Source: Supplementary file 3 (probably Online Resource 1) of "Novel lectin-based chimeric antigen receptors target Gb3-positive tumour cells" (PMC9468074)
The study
The authors engineer primary human T cells to carry chimeric antigen receptors (CARs) whose binding domain is a lectin for the glycosphingolipid Gb3, and test these cells on tumour lines and on synthetic membranes.

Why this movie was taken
Sorted T cells were mixed with giant unilamellar vesicles (GUVs), cell-sized lipid spheres of DOPC, cholesterol, Atto 647N-DOPE and 10 mol% Gb3, with no proteins. The T cells carry either the Shiga-CAR (Shiga toxin B-subunit as binding domain) or an empty vector (mock); one movie of each probably exists, and the file does not say which this is. Green: CellTrace CFSE dye in T cells. Red: far-red Atto 647N lipid in GUV membranes. Panels, left to right: merge, green, red, transmitted light. Live confocal imaging at 37 °C, 60x objective; printed clock 0 to 29.625 min, about 22.5 s per frame if evenly spaced. Scale bar 10 µm.

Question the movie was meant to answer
How do the T cells and the Gb3-containing vesicles behave towards each other over time?

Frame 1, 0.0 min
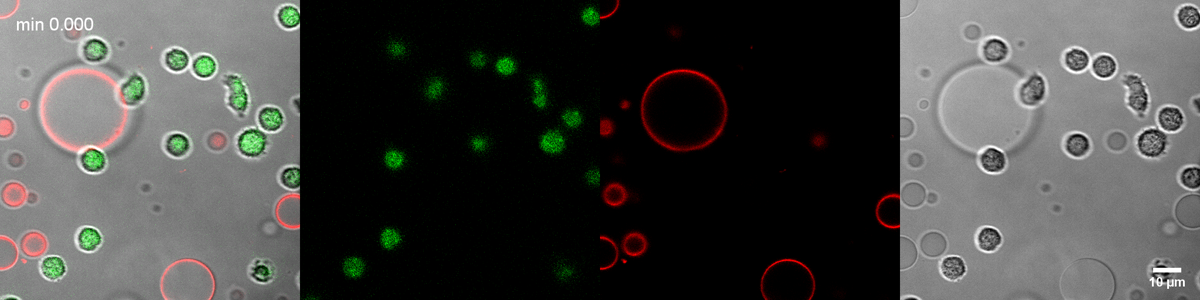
Primary human T cells, each carrying cytosolic CFSE, share the dish with giant vesicles that offer only lipid: a DOPC and cholesterol membrane marked by Atto 647N-DOPE, with Gb3 as the one specific ligand. A T cell normally reads peptide-MHC through its receptor, with help from adhesion pairs such as LFA-1 and ICAM-1. These vesicles carry no proteins, so any selective grip should come from a lectin binding domain. The Shiga toxin B-subunit is a pentamer with many Gb3 sites, and in other work it clusters Gb3 and bends pure lipid membranes inward. The experiment therefore asks whether a CAR built on it can hold, and perhaps deform, a bare membrane. Mock cells should lack that grip, and this frame cannot say which cells these are.

At the start most T cells are round and separate, as resting or freshly settled cells are, while one near a small group is elongated, suggesting it is already polarised and crawling. Three lie against or close to the largest vesicle, about 30 µm across, and one of them looks slightly flattened toward it. The vesicle membranes remain smooth, round and evenly labelled, with no lipid enriched at these contacts. Chance settling, or a cell tucked beneath the vesicle's curve, could explain them as well as binding.

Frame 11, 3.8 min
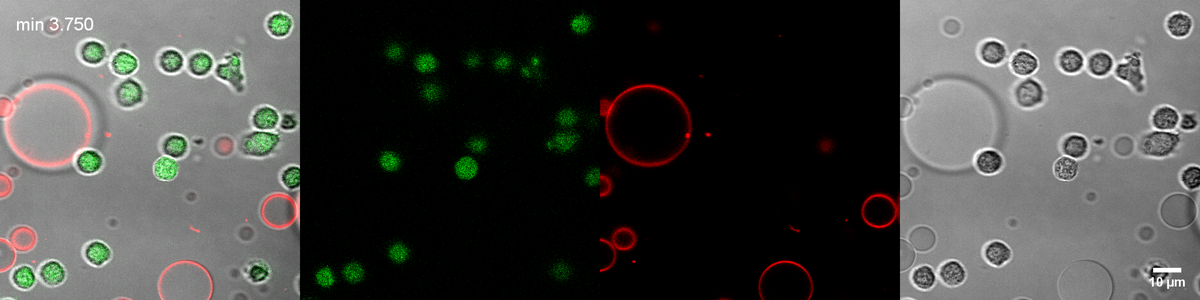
The T cells show no general grip on the lipid so far. The large vesicle drifts roughly 14 µm while the cells beside it barely move, and the flattened upper cell is left behind with a clear gap. No visible lipid strand is pulled out between them, so that contact was probably chance or very weak. The lower T cell still touches the rim, but the vesicle has slid or rolled past it, shifting the contact around its circumference. That could be a loose adhesion or simply an obstacle in the vesicle's path; the membrane stays round, with no lasting lipid enrichment there. Small lipid specks come and go on the vesicle and in the medium, also away from cells, and are probably lipid debris or tiny vesicles.

The elongated T cell keeps changing shape and advances toward a neighbouring pair, supporting active, actin-driven crawling. A second cell elongates too. Newly arrived cells come into focus beside others, probably still settling, so cell-cell proximity need not mean adhesion.

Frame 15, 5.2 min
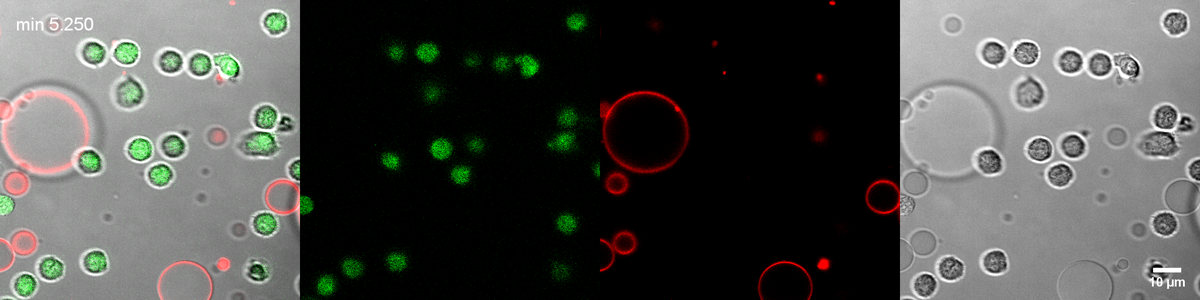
The T cells show a first hint of holding lipid, though only as small fragments. As the crawling T cell reaches the neighbouring pair, it pulls in its irregular, extended body and rounds up. A lipid particle appears at its edge at 4.1 min, lies on it by 4.5 min and is still just beneath it at 5.2 min. Smaller lipid specks also linger beside the T cells above the large vesicle. Lectin-Gb3 capture would explain this, but so would trapping in membrane folds or chance, since similar particles also appear away from cells. The rounding need not be a response to lipid.

The large vesicle has almost stopped drifting, and its lower T cell keeps the same contact site. The two may be loosely tethered, or simply at rest: the membrane stays round, with no clear local enrichment.

T cells are still arriving. One passes from a blurred shadow into focus within a minute, directly supporting settling as a source of cell-cell proximity.

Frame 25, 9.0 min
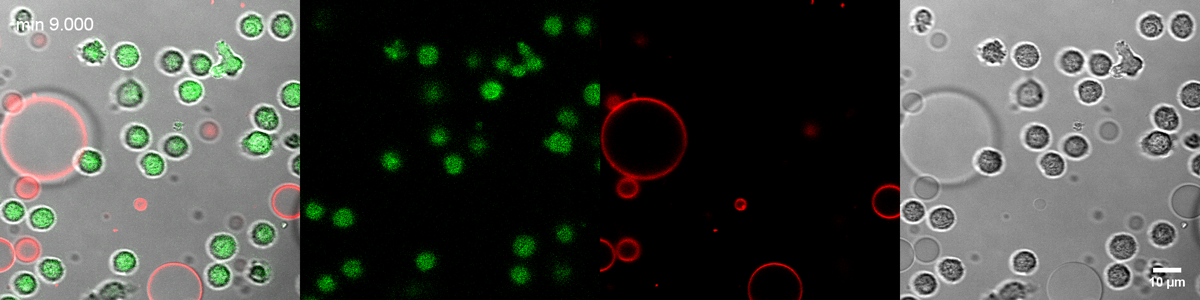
The T cells keep remodelling their own shape without gaining any clear hold on the vesicles. The crawling T cell beside the pair first gathers its CFSE-filled body into a small, bright ball with a paler extension (6.0–6.4 min), spreads, rounds by about 8 min, then throws out branched lobes by 9.0 min. Such cycling suggests actin-driven protrusion and contraction, and the earlier rounding was therefore not a lasting arrest. The lipid particle beneath it is gone from view by 6.0 min: it detached or left the focal plane, so stable lectin capture looks less likely. At the other end of that row, a T cell begins to ruffle by 6.4 min, just as a vesicle about 3 µm across that had sat between it and its neighbour leaves. That vesicle drifts off round and free, so it was not captured; the touch may or may not have triggered the ruffling.

The large vesicle swings about 5 µm by 6.4 min and back by 8.6 min, pivoting around its stationary lower T cell without losing contact, as a weak tether or a simple obstacle would allow. It then meets a small vesicle. Both stay separate and round, and no lipid builds up at the T cell.

Several T cells appear as refractile, out-of-focus bodies and sharpen within a frame or two, so sedimentation still drives most of the crowding.

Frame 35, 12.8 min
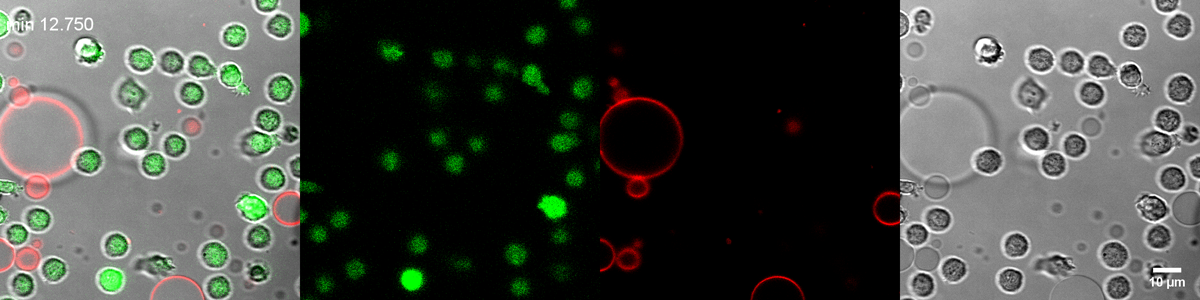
The T cells that move are exploring the substrate and each other, and still show no firm hold on the lipid. The crawling T cell reaches the end of the row, gathers into a rounder body by about 12.0 min, then trails a narrow CFSE-filled extension by 12.8 min, resembling a uropod or a new protrusion. A second, low-CFSE cell crawls roughly 15–20 µm, a typical actin-driven T-cell pace, and ends as a ragged, spread shape beside the lower vesicle. That vesicle's visible rim stays smooth, so the cell may be passing beneath it rather than gripping it.

The T cell at the large vesicle keeps its contact without lipid enrichment. Small vesicles remain against the same large vesicle, one shifting along its rim, so lasting proximity needs no T cell.

Two exceptionally CFSE-bright T cells appear, one round by 11.6 min and one irregular by 12.8 min. CFSE halves at each division, so they may have divided less or loaded more dye; brightness does not report activation.

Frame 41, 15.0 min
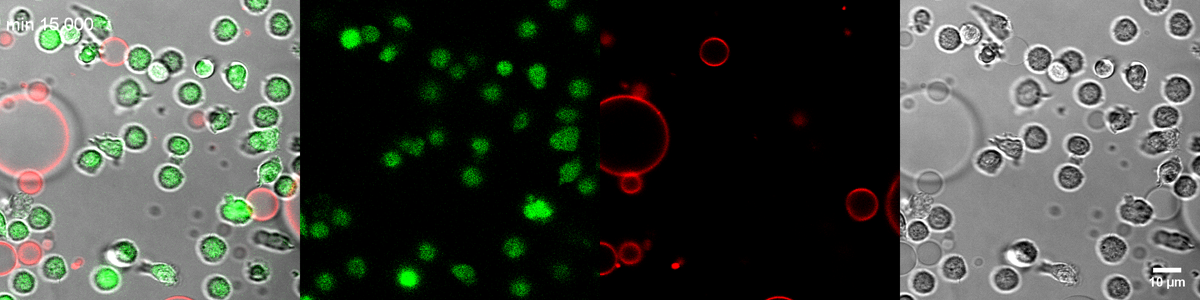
The clearest test of adhesion so far fails: the T cell that had touched the largest vesicle since early in the movie, while the vesicle pivoted around it, stays put as the vesicle drifts about 4–5 µm away, opening a gap from 13.9 min. No lipid tether forms between them, so this was probably an obstacle contact or a very weak bond. The lower vesicle likewise slips mostly out of view as the low-CFSE crawling cell stays behind. Small vesicles travel with the large one.

T-cell motility, by contrast, is increasing. The row's end cell and a neighbour elongate, and another cell crawls up to the T cell the vesicle has left. The irregular CFSE-bright cell repeatedly extends and retracts lobes. By 15.0 min a vesicle has moved against it, still round; a larger vesicle arriving behind may have pushed or carried it there, so capture remains unproven. A dim, round T cell now also lies against that larger vesicle's rim, without visibly denting it.

An irregular lipid fragment appears at 13.9 min and lies close to a newly landed T cell at 14.6 min, then is lost from view. A new vesicle settles among the upper cells, also undeformed.

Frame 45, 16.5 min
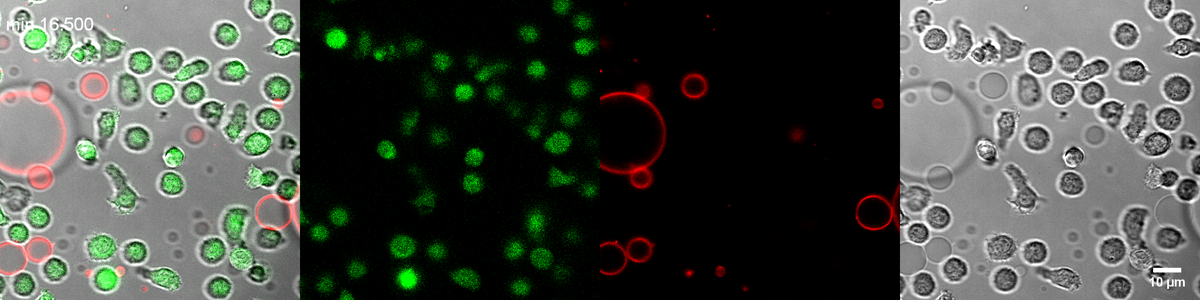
The T cells again let intact membrane go while their own motility rises. The vesicle that had come against the irregular, CFSE-bright T cell moves about 4–5 µm off it by 15.4 min, leaving a gap and no lipid strand, which weakens the capture reading. The vesicle among the upper cells drifts about 14 µm, brushes another T cell near 16.1 min and leaves it, still round. The gap at the large vesicle persists. One contact does last: the dim T cell at the field edge becomes wedged in the notch between two touching vesicles, which may trap it without any bond.

Shape change follows contact with the substrate or with other cells. One T cell appears as a blurred shadow at 15.7 min, is in focus by 16.1 min and stretches to roughly 18 µm by 16.5 min with no vesicle touching it, so substrate contact probably suffices for actin-driven polarisation. Another elongates along a neighbour, then rounds up beside it by 16.1 min.

The irregular cell dims as it elongates, too fast for dye dilution by division, so its earlier brightness partly reflected shape and focal section.

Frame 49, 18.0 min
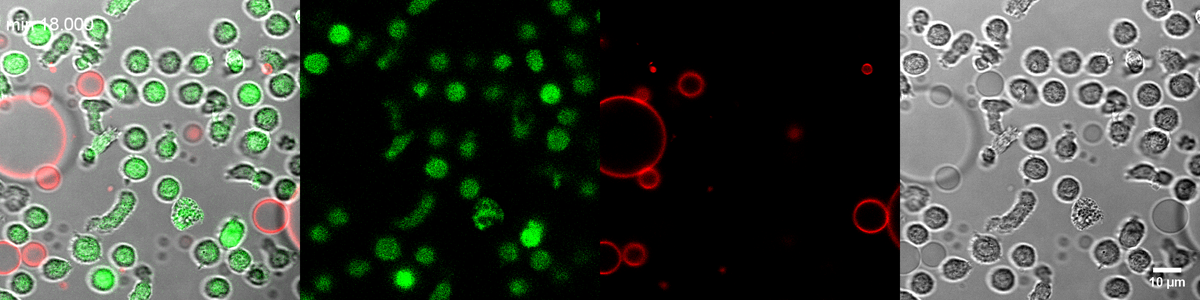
The T cells are still polarising without help from the vesicles. The crawling cell in the open area thins to two weakly joined CFSE lobes at 17.2 min, then re-forms as one continuous elongated body about 17 µm long, consistent with actin protrusion and rear contraction. Cells beside the largest vesicle stretch along each other rather than toward it. Their gap persists, and the vesicle hardly moves and stays round.

Arrivals continue: T cells enter focus at 17.2 and 17.6 min. The irregular CFSE-bright cell brightens again as an elongated, two-lobed body at 17.6 min and gathers into a compact oval by 18.0 min, which supports shape and focus, not arrival or division, as the source of its brightness changes. A coarse-grained cell, faintly shadowed at 17.6 min, lands at 18.0 min with rounded CFSE-excluding spaces. These are probably vacuoles or gaps between blebs, suggesting stress or death; they contain no visible Atto 647N-DOPE, so engulfed labelled vesicles are unlikely.

Two lipid specks flanking a bright T cell are gone by 16.9 min; a fainter one lies at that cell's edge at 17.2–17.6 min and then disappears, while another appears by an upper cell at 18.0 min. Such brief encounters do not establish Gb3 capture.

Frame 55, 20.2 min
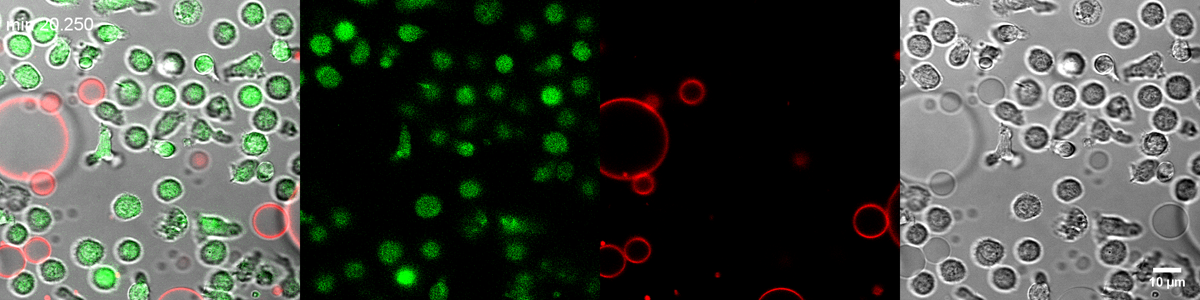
Individual T cells are still switching between a polarised, crawling state and a rounded one with no vesicle gripping them. The crawling cell in the open area is elongated until 18.4 min, draws its body forward and trails a tapering, uropod-like tail at 18.8 min, and is round from 19.5 min, consistent with actomyosin retraction. A lipid speck lies at its edge at 18.4 and 19.9 min but is absent at 18.8 and 20.2 min, so lasting Gb3 capture is not shown. Specks also lie at changing points around a round, CFSE-bright T cell from 19.5 to 20.2 min; one speck sliding over the cell or several passing by would look the same.

Two neighbouring T cells elongate toward each other, lie side by side by 19.1 min and part by 19.9 min, more like brief scanning than stable adhesion. The irregular CFSE-bright cell probably flattens and dims abruptly at 19.9 min, spreading toward the coarse-grained cell. That cell keeps its outline but lost much of its in-focus CFSE by 18.4 min, through dye leakage or a focus shift; death remains plausible.

The largest vesicle stays round and separated from the T cells beside it.

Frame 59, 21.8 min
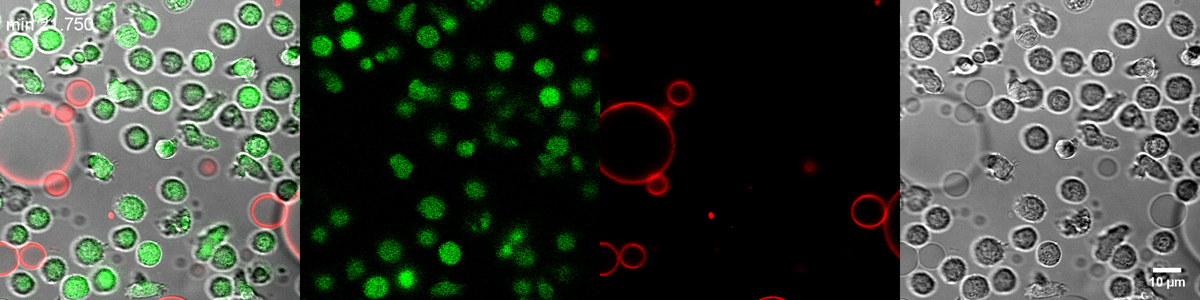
The T cells go on crawling and reshaping in the lipid's vicinity without being drawn to it. The elongated cell beside the largest vesicle gathers its body into one end by 20.6 min, leaving a faint CFSE tail, then rounds, broadens and becomes lobed by 21.8 min. Its centre advances roughly 8 µm along the gap rather than across it, consistent with actomyosin pulling the rear forward.

A newly arriving cell, a refractile shadow at 20.6 min, is about 14 µm long and in focus by 21.0 min, close to a small satellite vesicle. It contracts against neighbouring T cells by 21.8 min, while that vesicle shifts about 4 µm away toward the largest one, still round and with no lipid strand. Proximity during active spreading therefore did not produce visible capture.

The irregular CFSE-bright cell brightens as it compacts at 21.4 min and dims as it lengthens again, further support for a shape or focus effect. A lipid speck beside a round T cell at 21.8 min is only a brief encounter so far.

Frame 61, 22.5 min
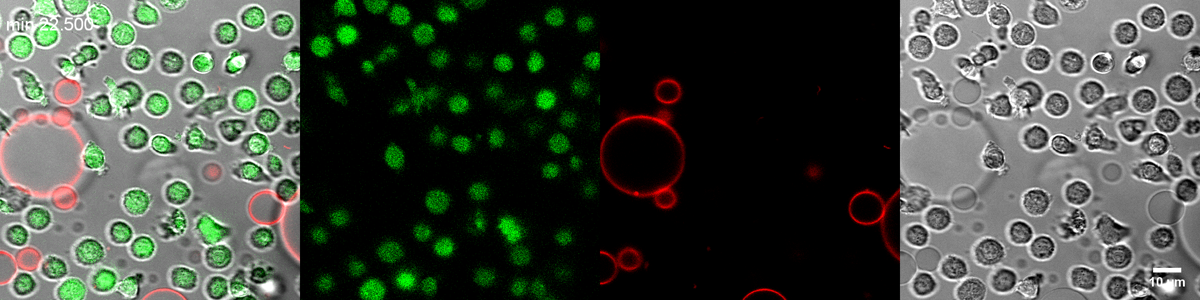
The T cell beside the largest vesicle now meets intact lipid again, but the vesicle does much of the approaching. The vesicle drifts about 5 µm toward the cell, with its lower satellite, while the cell itself shifts 3–4 µm. The cell's edge is ruffled at 22.1 min, with a frilly CFSE-filled extension away from the vesicle. By 22.5 min it has compacted into a teardrop against the rim, leaving a short, uropod-like tail, consistent with rear contraction and a front probably facing the lipid. The vesicle stays round with no Atto 647N-DOPE enrichment at the contact, so Gb3 binding and chance collision are still indistinguishable; whether they stay together under drift will be more telling.

Elsewhere, one T cell extends narrow, branched lobes over round neighbours, scanning cells rather than vesicles. Another reaches the upper small vesicle, which remains round. The lipid speck beside the round T cell is gone by 22.5 min, another transient encounter.

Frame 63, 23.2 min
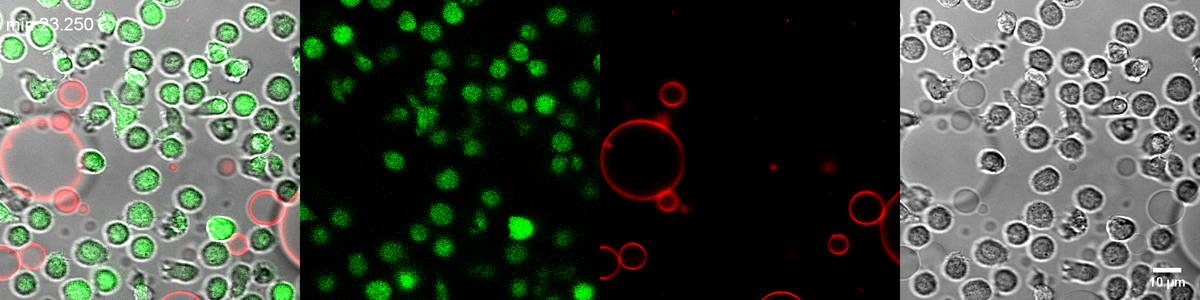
The T cell at the largest vesicle keeps its contact but stops behaving like a migrating cell. It draws in its tail and is round by 22.9 min, with CFSE filling a compact body, as actomyosin retraction would produce. The vesicle shifts only about 1–2 µm away and back, too little to test the grip. Its membrane does not spread onto or wrap the cell, and Atto 647N-DOPE does not accumulate there. A small inward lipid projection on the opposite rim at 23.2 min has no visible T cell in contact, so the lectin need not explain it.

The CFSE-bright cell extends a lobe at 22.9 min, then compacts as a vesicle about 7 µm across settles into focus against it. It has cycled this way without lipid, so the vesicle need not be the cause.

The branched cell advances about 6 µm and spreads among neighbours, while another T cell lands, round, in the open area.

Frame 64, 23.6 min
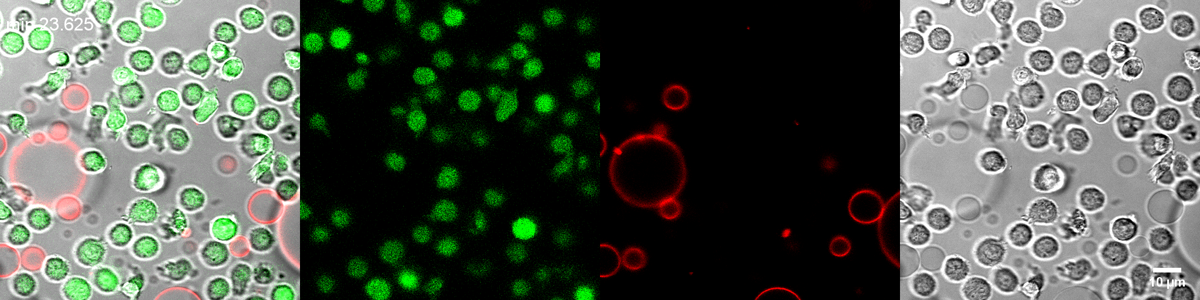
The T cell at the largest vesicle passes a modest version of the drift test. The vesicle shifts roughly 4–5 µm and its rim stays close to the round, nearly stationary cell, with no lipid strand or Atto 647N-DOPE enrichment. Because the vesicle moved partly past and toward the cell rather than away, this still does not establish a Gb3 grip. The vesicle's narrower, blurrier rim most likely reflects a different optical section, not shrinkage. The lipid projection on its far side is now a compact spot straddling the rim that moves with it, so my "inward projection" was probably an attached lipid fragment or membrane fold.

The CFSE-bright cell loses its lobes and becomes round beside the small vesicle, which remains undeformed. A lipid fragment appears near the coarse-grained cell, so far a single-frame encounter.

The branched cell gathers its body and trails a tapered extension, while one neighbour stretches into a tapered body and another elongates against an adjacent T cell, again without vesicle contact.

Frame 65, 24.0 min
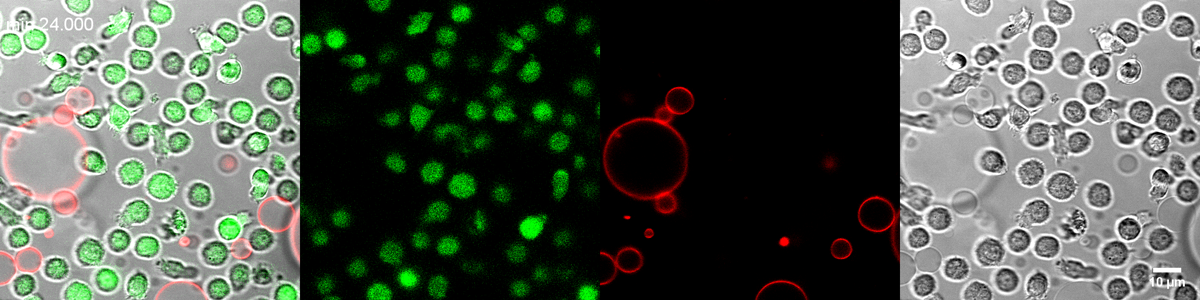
The T cell at the largest vesicle keeps its contact while the vesicle shifts about 4 µm, but again the membrane mostly slides along the stationary, round cell. Such motion preserves an obstacle contact as readily as a Gb3-lectin bond, and Atto 647N-DOPE does not concentrate there. The upper and lower satellite vesicles also stay close to the large one, so persistent proximity does not require a T cell. At the field edge, the dim T cell wedged between two vesicles loses the larger one after nearly nine minutes, with no strand pulled out.

A second full-sized T cell appears beside the recently landed one in the open area. The refractile body overlapping that cell at 23.6 min makes settling, with the first cell displaced, likelier than division.

The CFSE-bright cell extends a short lobe away from its small vesicle, which stays round. An elongated T cell separates from its neighbour by about 6 µm, while the formerly branched cell compacts into a teardrop. The lipid fragment near the coarse-grained cell persists but lies about 2 µm farther away, weakening a capture reading.

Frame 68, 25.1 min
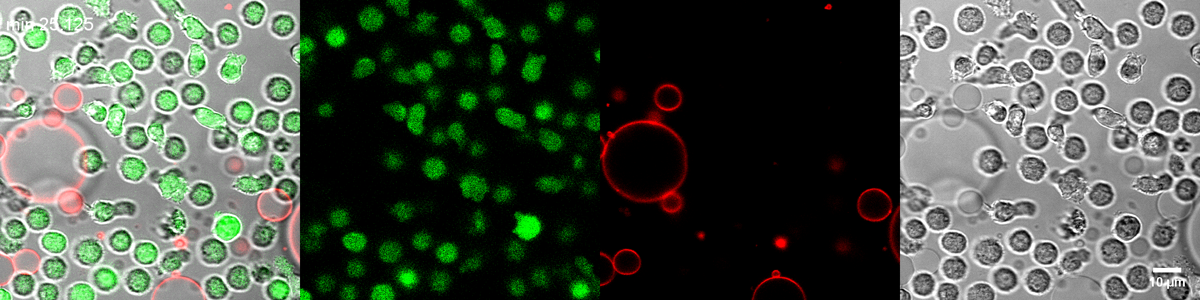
The T cells near the lipid now extend toward it without visibly deforming it. A cell below the open area polarises and crawls roughly 8–10 µm toward the largest vesicle's lower satellite, its ragged front stopping just short by 25.1 min. Another, thin cell reaches toward the upper satellite until 24.8 min, then appears drawn back into a compact body. Both satellites stay round with no lipid strand, so the approaches may be chance crawling rather than Gb3 sensing.

The round cell at the largest vesicle keeps its contact, but the vesicle shifts only 2–3 µm, a weak test. The rounded lipid particle beneath the coarse-grained cell comes closer at 24.4 min and lies farther off again by 24.8 min, as free drift would produce rather than a fixed bond.

The larger of the two cells in the open area, round until 24.4 min, extends a protrusion by 24.8 min and is lobed by 25.1 min with no vesicle nearby, again favouring actin remodelling triggered by the substrate. An elongated cell compacts and re-extends within 45 s.

The CFSE-bright cell's small vesicle blurs and fades, probably leaving the focal plane, so lasting capture is unproven. A tiny vesicle sits on the lowest vesicle from 24.8 min without evident T-cell help.

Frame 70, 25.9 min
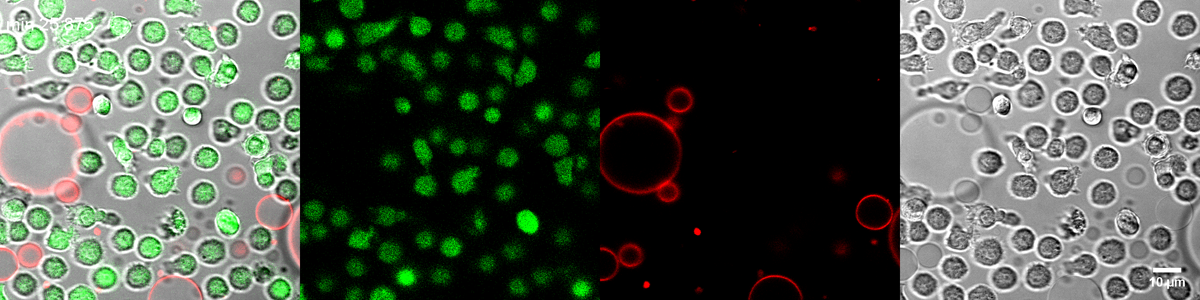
The T cell at the largest vesicle still shows no firm hold on Gb3-containing membrane. The vesicle drifts about 3–4 µm, partly away, while the round cell stays put; their overlap shrinks to a near-tangential contact, and no lipid strand or Atto 647N-DOPE enrichment resists the separation. The lower satellite moves with the large vesicle, even though the ragged cell that approached it keeps spreading nearby.

The upper satellite instead shifts about 4 µm to meet a T cell that had already rounded by 25.5 min, so that contact did not cause the rounding. A thin T cell extends toward its other side; pushing is possible, but drift is equally likely, and the vesicle remains round.

Away from lipid, an elongated T cell shortens by 25.5 min, then draws into a small, refractile CFSE-filled ball by 25.9 min, consistent with actomyosin contraction and loosening from the substrate. A nearby refractile shadow becomes a focused round T cell, so settling continues. The CFSE-bright cell changes from lobed to round, then oval, without an in-focus vesicle against it.

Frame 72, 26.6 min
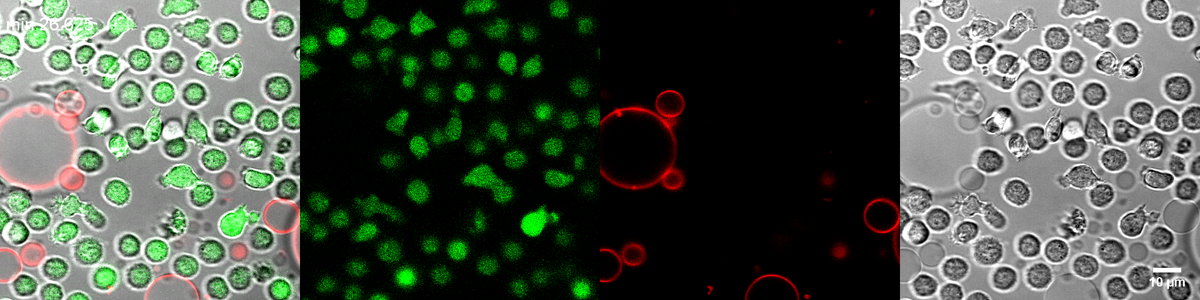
The T cells still let intact membrane go while they crawl. The upper satellite drifts about 4 µm off the rounded T cell it had met, and that cell re-spreads in another direction, with no lipid strand between them. The satellite now overlaps the thin T cell on its other side, but its rim stays round, so the cell's front probably lies above or below it. The large vesicle shifts roughly 2 µm from its stationary T cell, leaving them barely touching, again without Atto 647N-DOPE enrichment.

The CFSE-bright cell rounds, then by 26.6 min extends a narrow, branched process toward a vesicle that moves about 3 µm away. The process seems to stop short, and this cell has protruded without lipid before, so Gb3 sensing is not required.

The lobed cell in the open area extends, its body follows by about 6 µm, and it spreads against a round neighbour. The small, refractile cell that had contracted also re-spreads, so its rounding was reversible rather than death.

